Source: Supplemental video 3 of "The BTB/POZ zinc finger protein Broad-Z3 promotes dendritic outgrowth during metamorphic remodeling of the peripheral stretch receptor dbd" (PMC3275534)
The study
The authors image an identified sensory neuron of the Drosophila abdominal body wall, the stretch receptor dbd (dorsal bipolar dendrite neuron), in living pupae. dbd is remodelled at metamorphosis. They ask what forced expression of BrZ3, one isoform of the transcription factor Broad, does to it.

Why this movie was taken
It shows a dbd neuron with forced BrZ3 expression, for comparison with control movies. C161-GAL4 drives UAS-BrZ3 and the membrane marker mCD8::GFP (white) in a subset of dorsal multidendritic sensory neurons including dbd, so other neurons are also labelled; the neighbour ddaE is one the paper follows. No cell is labelled in the frames. Single panel; projections of two-photon z-stacks taken every 30 min, from 25 to 40 h after puparium formation (31 frames). Muscle and epidermis are not marked. The paper's figures have dorsal up and anterior left; this is presumably the same here. No clock or scale bar.

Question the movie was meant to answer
How do the cell body and processes of dbd change in position and shape over this period when BrZ3 is expressed?

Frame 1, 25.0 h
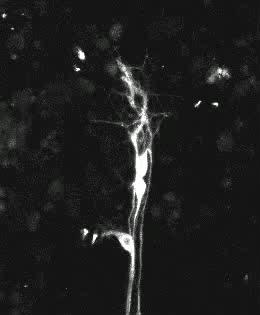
The dorsal body-wall sensory neurons carry membrane mCD8::GFP, which reveals both peripheral branches and axons heading ventrally toward the CNS. As known from other work, larval dbd is a bipolar stretch receptor, sending one dendrite anteriorly and one posteriorly along the body axis so that body-wall stretch can load it. At metamorphosis, ecdysone pulses reshape the neurons that survive, and Broad is a zinc-finger transcription factor in that hormone response. Forcing its Z3 isoform tests whether the isoform balance affects how dbd places its soma and reshapes its processes.

At 25 h, dbd is probably the isolated ventral cell: its soma, with a dim centre consistent with a nucleus excluding membrane marker, abuts the axon bundle and sends one short, curved process anteriorly. No posterior arm is evident, so it does not look classically bipolar; that arm may have been pruned, be too faint, or lie out of plane. The bright specks near its tip could be shed dendrite or engulfed material. More dorsally, at least two crowded somata, probably including ddaE, extend a braided dorsal arbor with fine side branches, suggesting outgrowth, though one frame cannot show direction. Without a control, none of this can yet be attributed to BrZ3.

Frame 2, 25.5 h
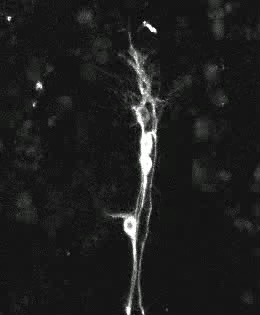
Dbd keeps its single anterior process but changes how it is joined to the soma. The teardrop cell body that tapered into a curved dendrite is now rounder around its dim nucleus, and a thinner, straighter process leaves near its dorsal edge, alongside the axons. This probably reflects cytoskeletal rearrangement or a change in tension or tilt. The process is about as long as before, so there is no clear growth or retraction, and still no posterior arm.

All the neurons shifted dorsally together, which points to tissue or specimen movement rather than migration. dbd does lie slightly farther from the dorsal somata, but one interval cannot separate soma movement from tissue stretching.

The bright specks beyond dbd's tip are gone, which favours mobile cells carrying engulfed membrane over fixed dendrite fragments. The dorsal neighbours have lost some longer side branches and now bear a fan of short, fine ones plus a thin leading extension, consistent with exploratory, filopodium-like turnover.

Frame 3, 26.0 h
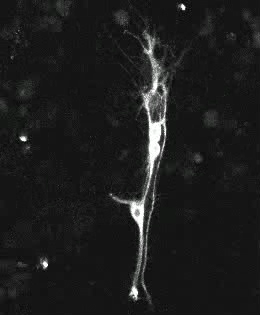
Dbd holds its position and keeps its single anterior process while its shape changes again. The whole sensory group has shifted dorsally and posteriorly together, and dbd's distance from the dorsal somata is nearly unchanged, which again points to tissue or specimen movement rather than migration. The soma is now angular, with a broad dendrite base and a taper into the axon. The rounding at 25.5 h was therefore short-lived, and a change in tension or tilt explains it better than lasting cytoskeletal remodelling.

The process is about as long as before, but it bends dorsally and ends in a small bright swelling. That could be a growth-cone-like tip or a retraction bulb; without a length change, neither is established. There is still no posterior arm.

The dorsal neighbours now extend longer, thin branches around a bushier tip, while the main shaft has not clearly advanced. With the losses at 25.5 h, this fits exploratory extension and withdrawal, probably actin-driven.

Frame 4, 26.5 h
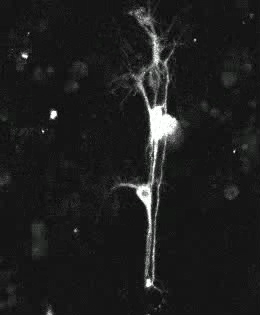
Dbd's anterior process now looks like an actively exploring dendrite. The terminal swelling of 26.0 h has given way to a thin, ventrally curving tip, and fine hairs fringe the shaft, mostly on its dorsal side. It reaches slightly farther from the soma, which weakens the retraction-bulb reading and favours early outgrowth, probably by actin-based filopodia. Very faint hairs may also cross the axons posterior to the soma, but there is no established posterior arm. The soma again shifts dorsally with its neighbours and keeps nearly the same spacing, so migration is still not evident.

A large, bright, rounded body now abuts the posterior side of the dorsal somata. Its abrupt arrival and hazy edge suggest a mobile blood cell carrying engulfed GFP membrane, though a soma newly brought into view is possible.

The dorsal neighbours' main shaft ends in a broad, growth-cone-like tuft, while an anterior branch spreads fine twigs, consistent with continuing arbor exploration.

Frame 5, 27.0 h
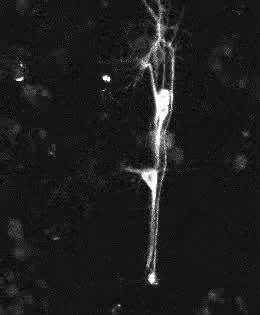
The whole sensory array is being displaced dorsally, and unevenly. The dorsal arbor moves most, dbd somewhat less, and the ventral end of the visible axons, where a bright spot sits, hardly at all, so the visible axon between that end and dbd lengthens. This gradient suggests body-wall stretch or tilt pulling on the nerve. dbd stays close to its former spacing from the dorsal somata, so independent migration is still not evident.

dbd's soma is now wedge-shaped, with a flat dorsal edge running into the anterior dendrite, as expected for a cell under changing tension. The thin curved tip and most dorsal hairs are gone, leaving a straighter, blunter, slightly shorter process. The extension at 26.5 h therefore looks like transient probing rather than sustained outgrowth. No posterior arm is established.

The large bright body has left the dorsal somata, supporting a mobile blood cell over a newly visible soma. The neighbours' anterior branch has lost much of its fine tuft and ends in a compact knot, consistent with continuing branch turnover; their dorsal tips have left the field.

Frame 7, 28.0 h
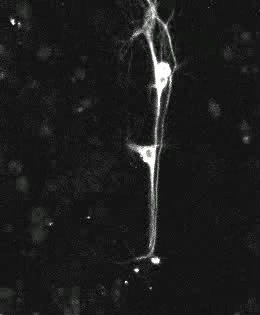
Dbd's anterior dendrite is thickening at its base rather than lengthening. At 27.5 h its ventral side bore a comb of short, bright protrusions; by 28.0 h these are mostly gone, leaving a broad, wedge-like process with a scalloped ventral edge that reaches slightly less far from the soma. Probably actin-driven protrusions were resorbed or merged into the base, although a change in tilt could also broaden its outline. A faint thread crosses the axons posteriorly, possibly an exploratory process, but still not an established posterior arm.

dbd and the dorsal somata move dorsally almost equally, so their spacing gives no evidence of active migration. The nerve's ventral bend lags, consistent with continued stretch or tilt.

At that bend a thin process, faint at 27.5 h and clearer by 28.0 h, runs anteriorly, separate from the bright spot. The spot may therefore be debris or a phagocyte rather than part of the axons. The neighbours' anterior knot has reopened into fine twigs, and a short spur now projects from the dorsal somata, consistent with ongoing exploration.

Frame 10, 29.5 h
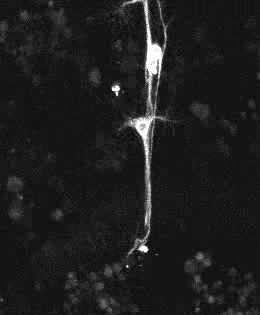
Dbd now looks bipolar: a posterior process leaves near the dorsal edge of its soma, crosses the axons and breaks into fine tips, opposite the persistent anterior one. Only short, changeable hairs reached posteriorly at 28.5 and 29.0 h, so the faint thread noted at 28.0 h was probably an early probe, one of which has since been strengthened. This restores the geometry of a longitudinal stretch receptor, although the arm's persistence is untested.

dbd also closes steadily on the dorsal somata, by roughly an eighth, while drawing away from the ventral bend. Uniform stretch would widen both gaps, so relative displacement is now plausible. The dorsal arbor pulls ahead of its own somata, however, so those cells may be lagging rather than dbd migrating.

A bright body touched the anterior process at 29.0 h and has left, as expected of a mobile phagocyte; the process remains, ending in fine twigs. At the bend, the ventral process has swung ventrally and forked.

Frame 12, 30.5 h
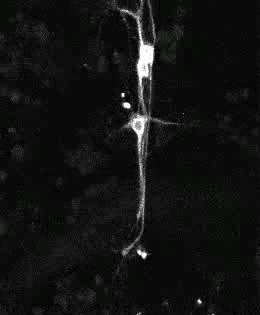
Dbd keeps and strengthens its posterior arm, so this now looks like an established process rather than another brief probe. The frayed tips of 29.5 h have resolved into one straight shaft, and its distinct portion reaches modestly farther from the soma, consistent with a favoured branch gaining microtubules while its filopodia are withdrawn (a guess). The anterior process remains less settled: it shrank to a short tuft at 30.0 h, then sent a thin, faint extension anteroventrally. Fine hairs also crown the soma's dorsal edge.

My 29.5 h suggestion of steady approach to the dorsal somata is weakened: that gap widened at 30.0 h, then narrowed as the lower of those somata slipped ventrally, so dbd migration remains unproven.

A bright body approached dbd's dorsal-anterior shoulder and now appears as two pieces, as a phagocyte carrying engulfed membrane might. The ventral process swung anteriorly again and ends in a swollen tip with faint filaments, consistent with continued exploration.

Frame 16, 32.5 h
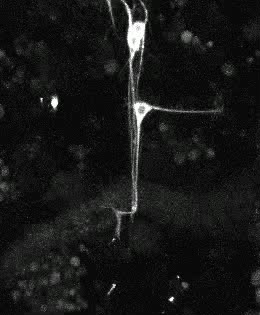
Dbd resolves its two-armed shape in favour of the posterior side. The anterior process is gone by 31.0 h, while the posterior arm makes its main advance in that same half hour. After that it mostly holds its length and becomes brighter along its outer half, as expected if a probing tip is being consolidated into a stable, probably microtubule-filled shaft. By 32.5 h a faint tuft turns dorsally at its end. The bipolar state of 29.5 h was therefore transient.

The soma changes sides of the nerve: it lay anterior to the axons at 30.5 h, overlaps them at 31.0–31.5 h, and sits posterior to them from 32.0 h, drawn out toward the arm's base. Most of this relative shift comes from the axons and dorsal somata moving anteriorly by about half a soma width while dbd stays nearly still, so its new arm may be holding it in place rather than dragging it; active translocation or twisting of the nerve remains possible. dbd also falls farther behind the dorsal somata, which argues against independent dorsal migration.

The paired bright bodies depart anteriorly together, fitting one mobile phagocyte, and the bright spot at the nerve bend also detaches and leaves, so it was not part of an axon. The ventral process re-forms with a clear anterior–ventral fork over a dim oblique band, probably a larval muscle that persists into the pupa.

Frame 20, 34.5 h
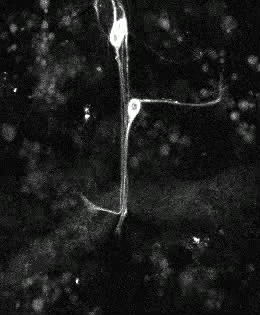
Dbd's posterior arm resumes growth, but its tip steers dorsally instead of continuing along the body axis. The tip opens into a fan of fine filaments at 33.0 h, curves by 33.5 h, fans again at 34.0 h and forms a clear elbow by 34.5 h, with a thin dorsal segment beyond it. This resembles growth-cone turning, probably as filopodia on one side are stabilised by a local substrate that the frames do not reveal, while the shaft behind consolidates.

A short anterior spike crosses the axons at 33.0 h but is gone by 33.5 h, so dbd remains one-armed. Its soma rounds into a teardrop below the arm's base, keeping its place beside the axons and about four soma widths from the dorsal somata. In the study's control movie, dbd and ddaE come together at about this age and then part with dbd on the dorsal side; here no such meeting occurs.

The ventral process loses its ventral fork, then extends anteriorly behind a fan-like tip over the dim oblique band, which stands out more strongly by 34.5 h; a separate short ventral projection lengthens at the nerve bend. The dorsal neurons also appear to send a very faint, thin branch posteriorly.

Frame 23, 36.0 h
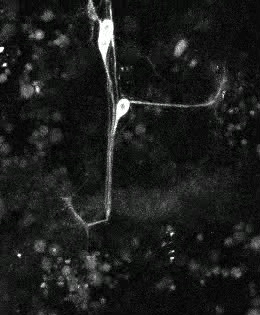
Dbd keeps its single posterior arm and now seems to consolidate the turn rather than start a new direction. The sharp elbow of 34.5 h opens into a smooth curve, the shaft straightens, and the dorsal segment, still faint at 35.0 h, becomes thicker and more distinct by 36.0 h, ending in a hazy fan. The tip reaches modestly farther from the soma, so growth is slow. Probably microtubules are filling the turned segment while actin-based filopodia keep probing ahead.

The soma stays posterior to the axons, but it tilts toward the arm and the once-straight nerve bows slightly toward it. Tension along an anchored arm could cause both, strengthening the idea that the arm pulls the soma, although tissue twisting would look similar. There is no clear dorsal migration, and no anterior process returns.

The short projection at the nerve bend is largely gone by 35.0 h, so its lengthening was transient. The ventral process lengthens, bends more sharply dorsally and sprouts a small ventral spur at its elbow by 35.5 h. The dorsal neurons' faint posterior branch persists.

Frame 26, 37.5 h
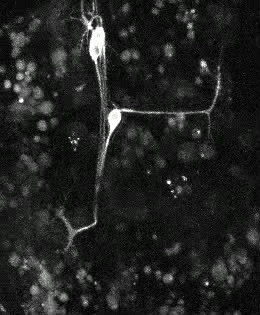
Dbd's posterior arm now ends in a T rather than a simple turn. The smooth curve persists at 36.5 h, but by 37.0 h it tightens into a corner bearing a short ventral spur, which lengthens by 37.5 h into a thin branch opposite the dorsal one. The dorsal branch straightens and lengthens considerably, with a faint leading tip, while the longitudinal shaft barely grows. My 36.0 h idea of a consolidated single turn needs correcting: a second direction has opened. Probably the arm has met a dorsoventral substrate, not visible here, that guides growth both ways, with microtubules invading the older branch first. A cluster of granular, roving cells crowds the corner at 36.5 h, draws back at 37.0 h and has left by 37.5 h, so it may have hidden the spur's start or disturbed the tip.

The soma, now more stretched into its axon, leaves a clearer gap from the loosened nerve strands. This fits tension from the arm, although the oblique band near the nerve bend fades out over the same interval, a sign that tissue tilt or depth is changing. The soma again shows no dorsal migration, lying slightly closer to the ventral bend.

The ventral process thickens its elbow spur into a second branch, making a firm Y. No anterior arm returns to dbd.

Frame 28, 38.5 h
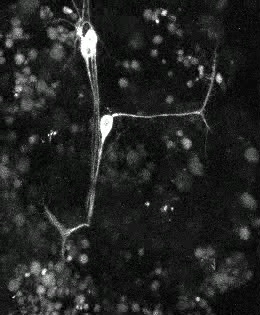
Dbd now puts its growth into the ventral half of the T. Its ventral branch lengthens and strengthens by 38.0 h, then angles posteriorly and splits by 38.5 h into a firmer short stub and a very faint, longer thread. The dorsal branch becomes more evenly bright without clearly lengthening. Probably microtubules are stabilising the older branch while actin-based filopodia test routes ventrally; the posterior slant means the supposed dorsoventral guide, if present, does not tightly constrain this side.

The longitudinal shaft keeps its length, so dbd is branching at its far end rather than extending along the body axis. By 38.5 h that shaft is slightly wavy instead of taut, which weakens my suggestion that it steadily pulls the soma, although tissue movement could also slacken it. The soma remains teardrop-shaped, just posterior to the axons, and slips slightly ventrally relative to the dorsal somata: still no dorsal migration.

The ventral process extends both arms of its Y. dbd regains no anterior arm; only a tiny tuft persists dorsal to its soma.

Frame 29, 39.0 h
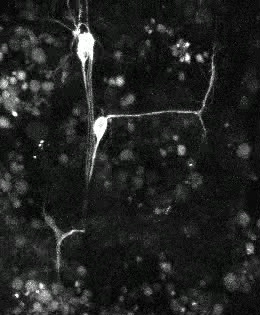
Dbd keeps its T-shaped posterior arm but prunes its ventral probing: the very faint long thread of 38.5 h is gone, while the firmer stub survives, slightly longer and ending in a frayed tip. This fits filopodia testing routes and one being stabilised, probably by microtubule entry. The dorsal branch holds its length, suggesting that growth there is slowing.

The shaft straightens again and lengthens slightly, so the waviness at 38.5 h was transient and says little about sustained tension. The soma stays teardrop-shaped just posterior to the axons, and its spacing from the dorsal somata is almost unchanged: no clear migration.

All the axons fade together ventral to dbd, while the ventral process beyond stays distinct. They have probably dipped out of the imaged depth rather than degenerated. That process clearly extends the ventral arm of its Y, whereas its anterior arm changes little. The dorsal neurons' faint anteroventral branch becomes more distinct and appears forked.

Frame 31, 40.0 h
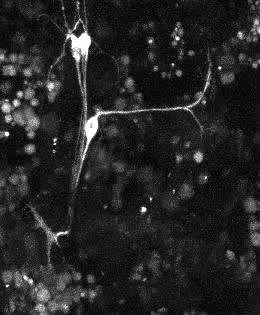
Dbd ends the movie still one-armed, but its T relaxes into a Y. The shaft now runs through a smooth bend into the dorsal branch, while the ventral branch becomes a thin side branch with a faint, frayed tip. The fork lies slightly closer to the soma although both tips reach slightly farther posteriorly, so branches under tension have probably pulled the corner open or partly zipped together at their bases. The dorsal branch brightens without lengthening, consistent with it becoming the main, microtubule-filled path.

The soma keeps its spacing from the dorsal somata and its place posterior to the axons, so no dorsal migration is established, and no anterior arm has returned. In the study's control movies dbd also has a single posterior arm by this age, so one-sidedness alone is not a sign of BrZ3. The lasting fork, and a soma still ventral to all its labelled dorsal neighbours, are what set this cell apart.

Faint axons again join the ventral process, supporting dipping out of depth at 39.0 h rather than degeneration. That process shortens its ventral arm, extends its anterior one and sprouts spurs at its fork. The dorsal neurons' anteroventral branch now clearly joins their somata, while a faint posterior branch arches ventrally, so exploration continues.

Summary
Dbd is a sensory neuron rebuilding its processes during metamorphosis, and mCD8::GFP outlines its membrane as it does so. Known biology supplies the setting: ecdysone drives remodelling, and Broad acts in that response. Among sensory neurons, one survey found Br-Z3 only in photoreceptors, and forcing it in clock neurons caused excess sprouting [PMC2780399]. From 25 to about 29 h, the presumed dbd keeps one short anterior process that repeatedly sprouts and loses fine protrusions. A posterior process is clear by 29.5 h, so dbd is briefly bipolar. By 31.0 h the anterior process is gone and the posterior one has advanced. The soma passes from anterior to posterior of the axons by 32.0 h. The arm turns dorsally by 34.5 h, gains a ventral branch by 37.0–37.5 h, and ends at 40.0 h as a long shaft with an asymmetric fork. Exploratory, probably actin-based tips thus give way to a few lasting branches, probably stabilised by microtubules. The dorsal neighbours and a ventral process at the nerve bend keep changing throughout.

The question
The shape change is clear: dbd goes from one anterior process (25.0 h), through a bipolar stage (29.5–30.5 h), to a single posterior arm (31.0 h), which turns (34.5 h) and forks (37.5–40.0 h). The soma becomes a teardrop and crosses to the posterior side of the axons between 30.5 and 32.0 h. It shows no sustained dorsal migration: the spacing to the dorsal somata, probably including ddaE, fluctuates around four soma widths and ends slightly wider. In the study's control movies dbd and ddaE move in opposite directions along the nerve, come together at about 32–33 h and part with dbd dorsal. Here dbd never reaches its neighbours and stays ventral to them, so the normal exchange of positions probably fails with BrZ3. Control dbd neurons also end with one posterior arm, and one of them loses an early anterior dendrite, so those features are not BrZ3 effects. The lasting fork probably is: the control arms are unforked at 40 h, while a second BrZ3 dbd forms a similar T. Few cells are compared, no cell is labelled by name, and tissue movement and tilt limit position measurements.

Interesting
1. dbd loses its anterior arm as its posterior arm advances (30.5–31.0 h), and its soma then lies across the axons. The arms may compete for material, and the survivor may hold the soma while the nerve shifts anteriorly past it. The sequence is fairly certain, the causes are not. Laser-cutting the posterior arm should show whether the anterior arm recovers and the soma recoils.

2. The arm's far end branches dorsally and ventrally, as it does in a second BrZ3 cell, which suggests a transverse guide such as a muscle edge or epidermal boundary that a control arm ignores. Confidence in the guide is low, because the fork opened into a Y by 40.0 h. Imaging with muscle and epidermal markers, then ablating the candidate, would test this.

3. A dendrite-like process grows from the nerve bend from 27.5 h with no obvious soma of its own, over a dim oblique band visible from about 30.5 to 37 h. The band may be the persisting dorsal internal oblique muscle 3, on which ddaE is known to lie [PMC2762467], so the process could be a ddaE dendrite that followed the nerve ventrally, a sprout from an axon, or an arm of a cell out of depth. The growth is certain, its origin is not. Single-cell labelling and deeper stacks, with muscle and dendrite markers, would identify it.

